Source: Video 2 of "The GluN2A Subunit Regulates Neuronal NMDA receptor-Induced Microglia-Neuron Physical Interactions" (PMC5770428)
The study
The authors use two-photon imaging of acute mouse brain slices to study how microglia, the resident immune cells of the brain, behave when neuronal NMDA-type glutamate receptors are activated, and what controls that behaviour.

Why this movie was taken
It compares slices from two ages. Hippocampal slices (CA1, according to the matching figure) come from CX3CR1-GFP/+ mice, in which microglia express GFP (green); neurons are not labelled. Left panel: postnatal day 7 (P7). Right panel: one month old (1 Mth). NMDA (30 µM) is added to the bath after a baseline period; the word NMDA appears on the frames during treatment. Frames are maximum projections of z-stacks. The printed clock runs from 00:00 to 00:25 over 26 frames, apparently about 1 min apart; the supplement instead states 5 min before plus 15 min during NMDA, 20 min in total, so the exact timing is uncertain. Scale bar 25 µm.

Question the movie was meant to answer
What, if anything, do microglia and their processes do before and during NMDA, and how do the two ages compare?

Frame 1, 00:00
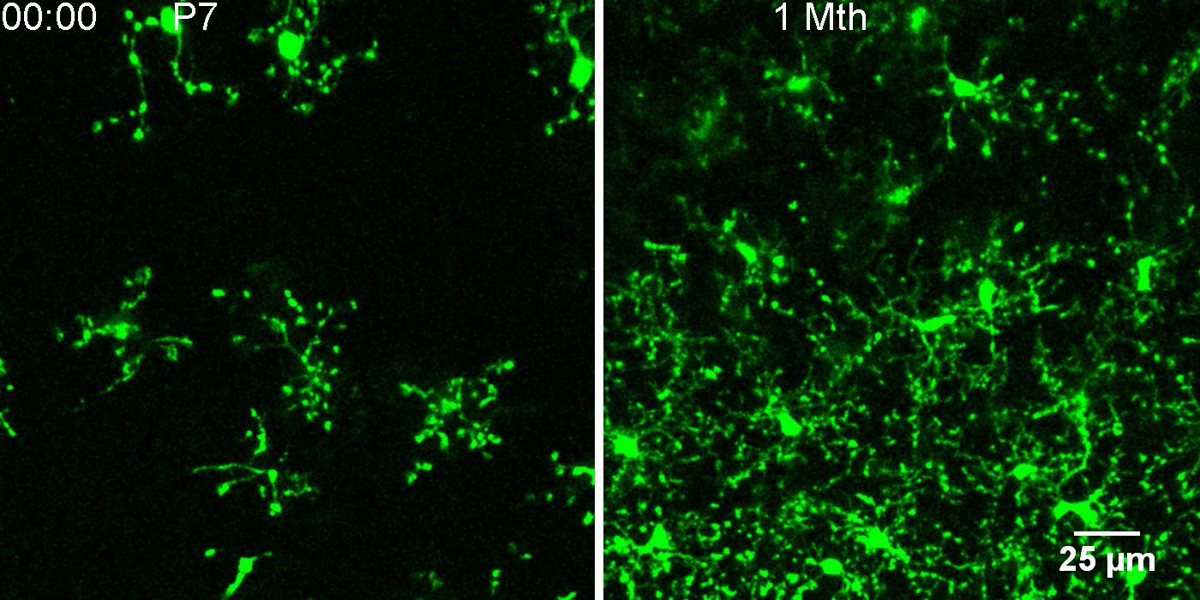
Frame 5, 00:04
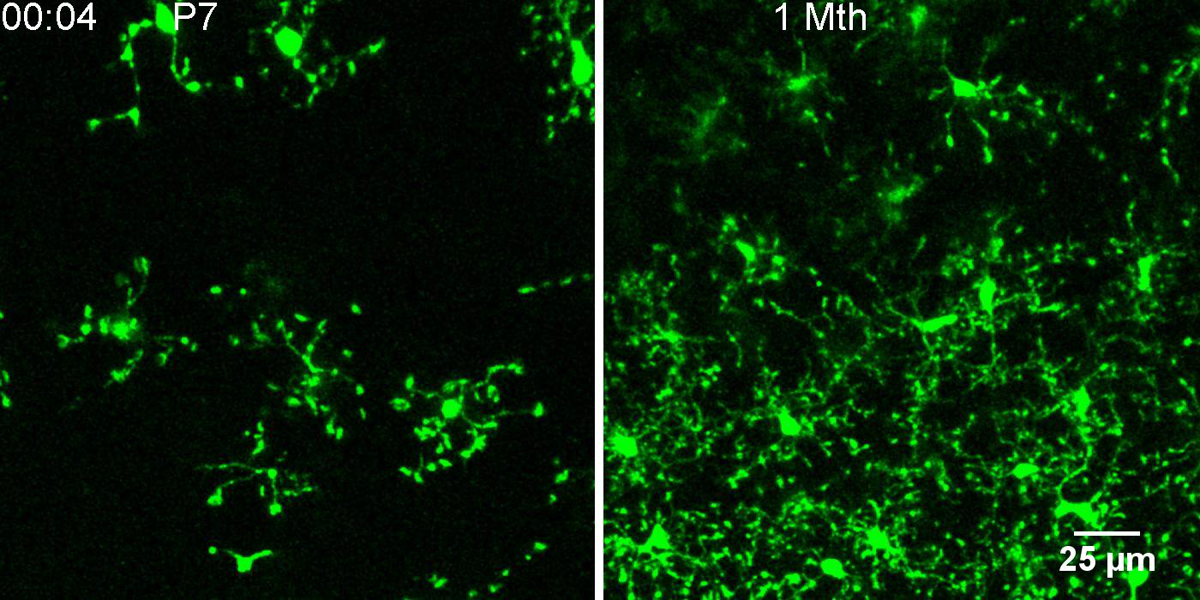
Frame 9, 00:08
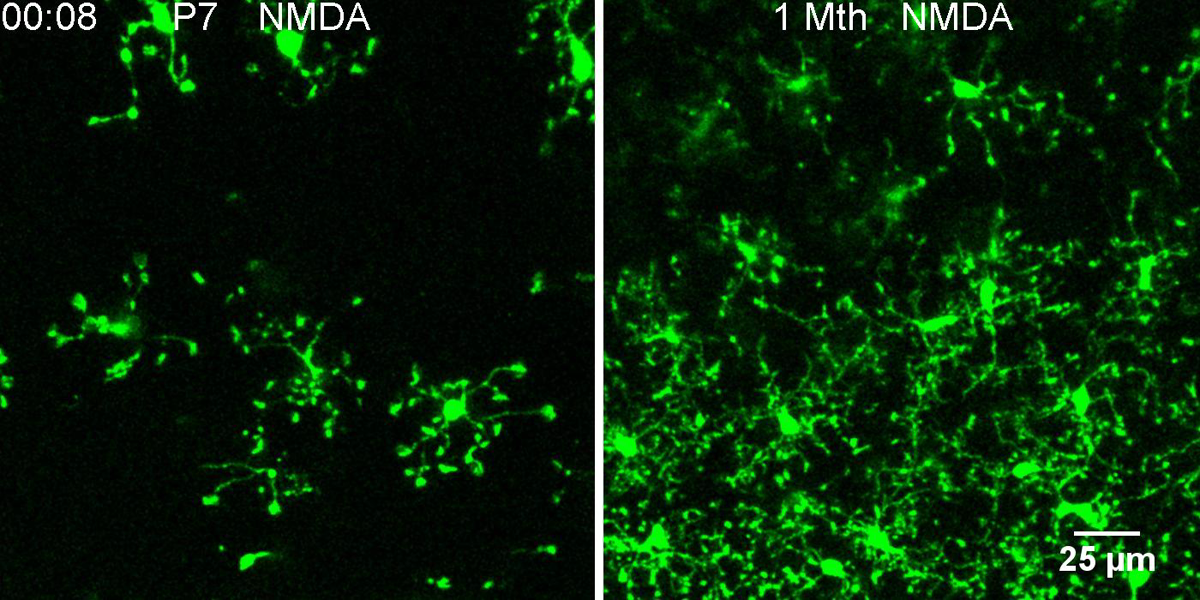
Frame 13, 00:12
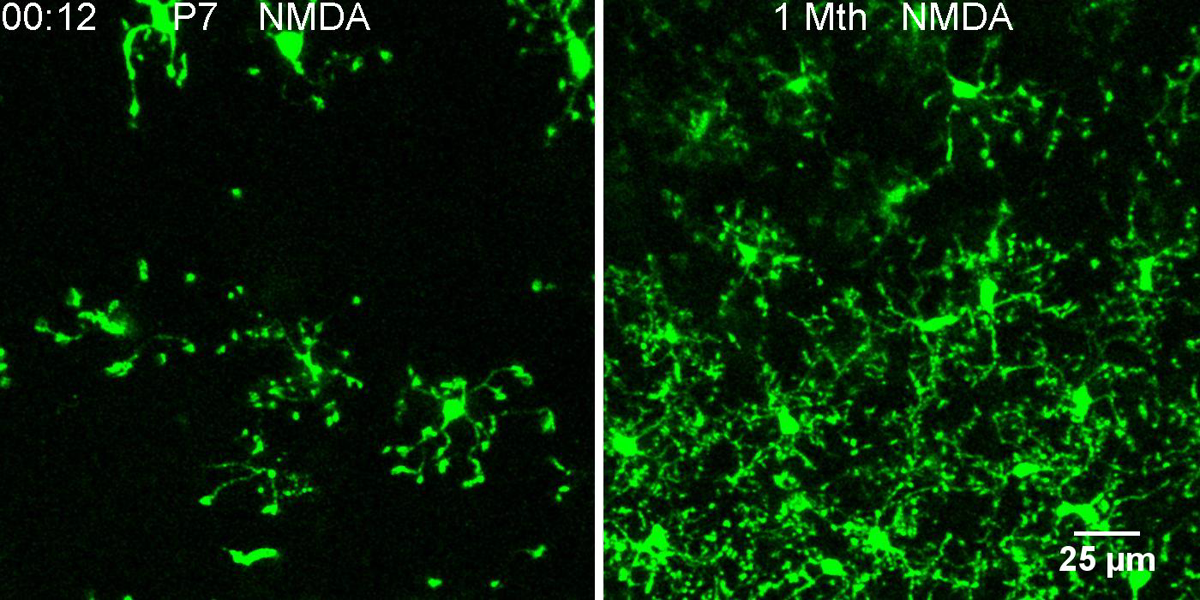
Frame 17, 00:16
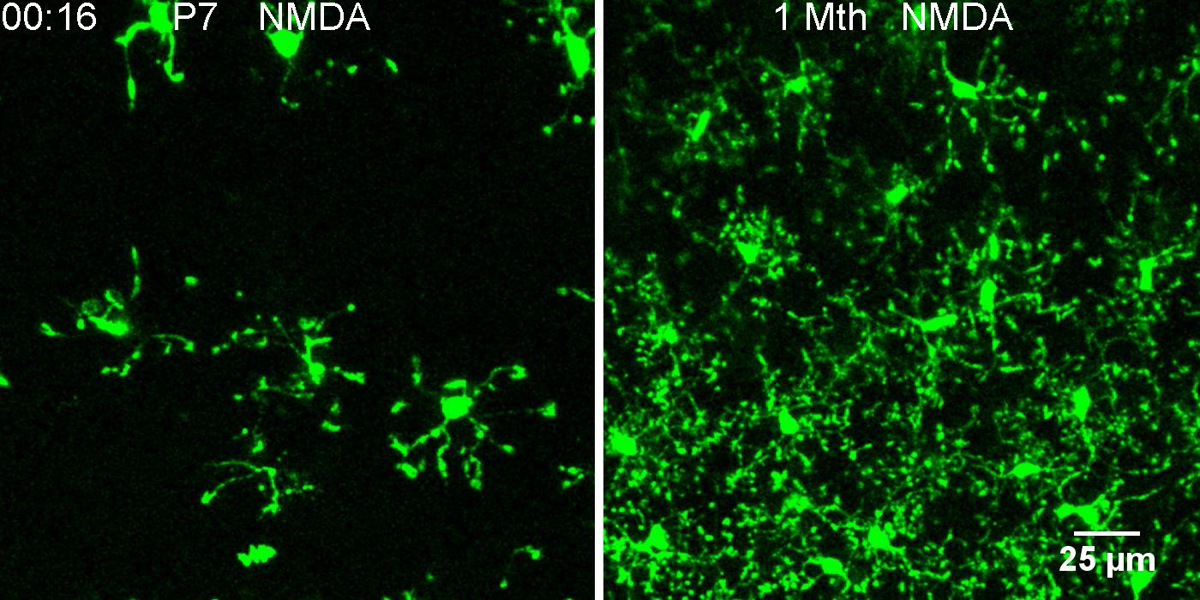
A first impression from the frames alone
The older network changes texture from continuous filaments to many short bulbs, so the area gain may not be simple extension. Before NMDA the frames show long, fine, traceable branches. From about 00:14 the same tissue is dominated by short bulbs and dashes, with fewer long parent branches to follow. Inference: process area could rise through new terminal tips, swelling of existing tips or beading of branches, as well as through longer processes. NMDA is known to swell neurons, and this could also deform nearby microglial processes. Extension and tip formation would have different cellular mechanisms.

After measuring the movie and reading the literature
Microglial network gets denser, with no detected swelling
In the single one-month slice shown, NMDA makes the microglial mesh look like a field of short bulbs, but measurement shows about a third more process length and a third more bright spots at nearly unchanged apparent thickness, which crowding alone can reproduce; mild beading is not fully excluded.

Microglia in the one-month slice respond to NMDA by putting more process into the neuropil. The first reader saw that the mesh also looked different, as if filaments had become short bulbs, and asked whether the area gain might be swelling, beading or new tips.

First, what cannot be tested: there are no raw stacks, no vehicle control, no neuronal label, and process widths are near optical resolution. This is one slice.

The visual impression is real: late frames are crowded with short dashes. The numbers do not show a net change in the processes. In the dense band below the cell layer, skeleton length rises 35% and spots 30%, while spots per length, ends per length, segment length, blob-like fraction and width hardly move. A second segmentation agrees, and soma-connected length grows. Superimposing process-only copies of baseline frames reproduces all ten late measures within about 2 SD, including the drop in alignment. Simulated swelling and blur are clearly detected; simulated beading is detected mainly by variation along branches.

Several measurements lean the other way. Long coarse ridges become a smaller share, and frame 26 falls below the density control. Segments shorten between frames 21 and 26, back to baseline. Variation along branches is flat where added density lowers it, so mild beading may be masked. One of eight somata comes into focus and one loses edge sharpness, so axial movement contributes locally.

I therefore hold crowding by more, similarly thin processes as the main cause at about 70%. Longer branches and proportionate branching cannot be separated in projection; mechanism is untested.

Sibling movies bound this. Among seven mature CA1 agonist panels, clear fragmentation beyond density appears in two (V1 ifenprodil plus NMDA, V6 glutamate), partially in two, only in blob fraction in one, and not in two, this movie included. V3 shows wider processes. In V1 somata shrink or appear late, so a depth shift is a serious alternative.

The paper reports the area gain (Fig. 3a,b) and bulbous-tipped contacts after NMDA (Fig. 2b). Its index is thresholded area in the cell body layer, so the reader's methodological point is fair: area alone cannot distinguish extension from tips. Fig. 4c plots SR as nearly flat, whereas this slice's SR-like band rises under a different measure. Nearest related work describes the same global extension.

Overall: mainly a density effect of a reported response, of low interest, with a weak lead on late thinning in two sibling panels.

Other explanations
1. New tips out of proportion to length: tips rise, but ends and spots per length do not. About 7% as main cause; branching in proportion to length is not separable from extension.
2. Swelling of processes: width -2%, though half-height area is +7%. About 3% here. In sibling V3 (1 of 7 panels) width rises 5% and half-height area 28%, so swelling or merging cannot be dismissed there.
3. Beading or fragmentation: flat variation along branches, but higher than the density controls and biased to long segments; late ridge loss. About 10%.
4. Axial shift or slice swelling: one of eight somata comes into focus, one loses edge sharpness. About 8% as main cause, more as a local contributor in the upper field.
5. Display or brightness scaling: a simulated 1.27x gain raises length 16% and spots 9%, short of the +48%/+43% seen in that crop; the P7 panel falls 18% in length. About 2% as main cause.
6. Neuronal swelling deforming microglia: neurons unlabelled, untested.

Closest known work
Nearest opened: PMC5770428 (source): same slices, process extension as thresholded area, bulbous-tipped contacts; does not separate length, tips and width. PMC5237828 (opened): NMDA/P2Y12-dependent extension is global, 'exhibited by all processes', and distinct from local convergence; no beading analysis in passages read. PMC4916329 (opened): axonal swelling attracts microglial processes in cortical slices; the swelling is neuronal. PMC5783715 and PMC5015055 (abstracts only): microglial motility modes; LTP and process dynamics. The 2014 NMDA-outgrowth papers were seen only as citations. What is left as new here: only the measurement that, in this one slice, apparent calibre and continuity stay nearly constant as density rises.

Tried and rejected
Swelling, beading, blur and gain simulations. Threshold-based component size was noisy and threshold-dependent. Hessian isotropy at spots had outliers and was not used. z values from consecutive frames are not treated as statistics. V7 (laser injury) was not opened. An earlier draft called V4 4-min NMDA clearly fragmented; its segment change (-7%) is within baseline noise, so it is now 'partial'.

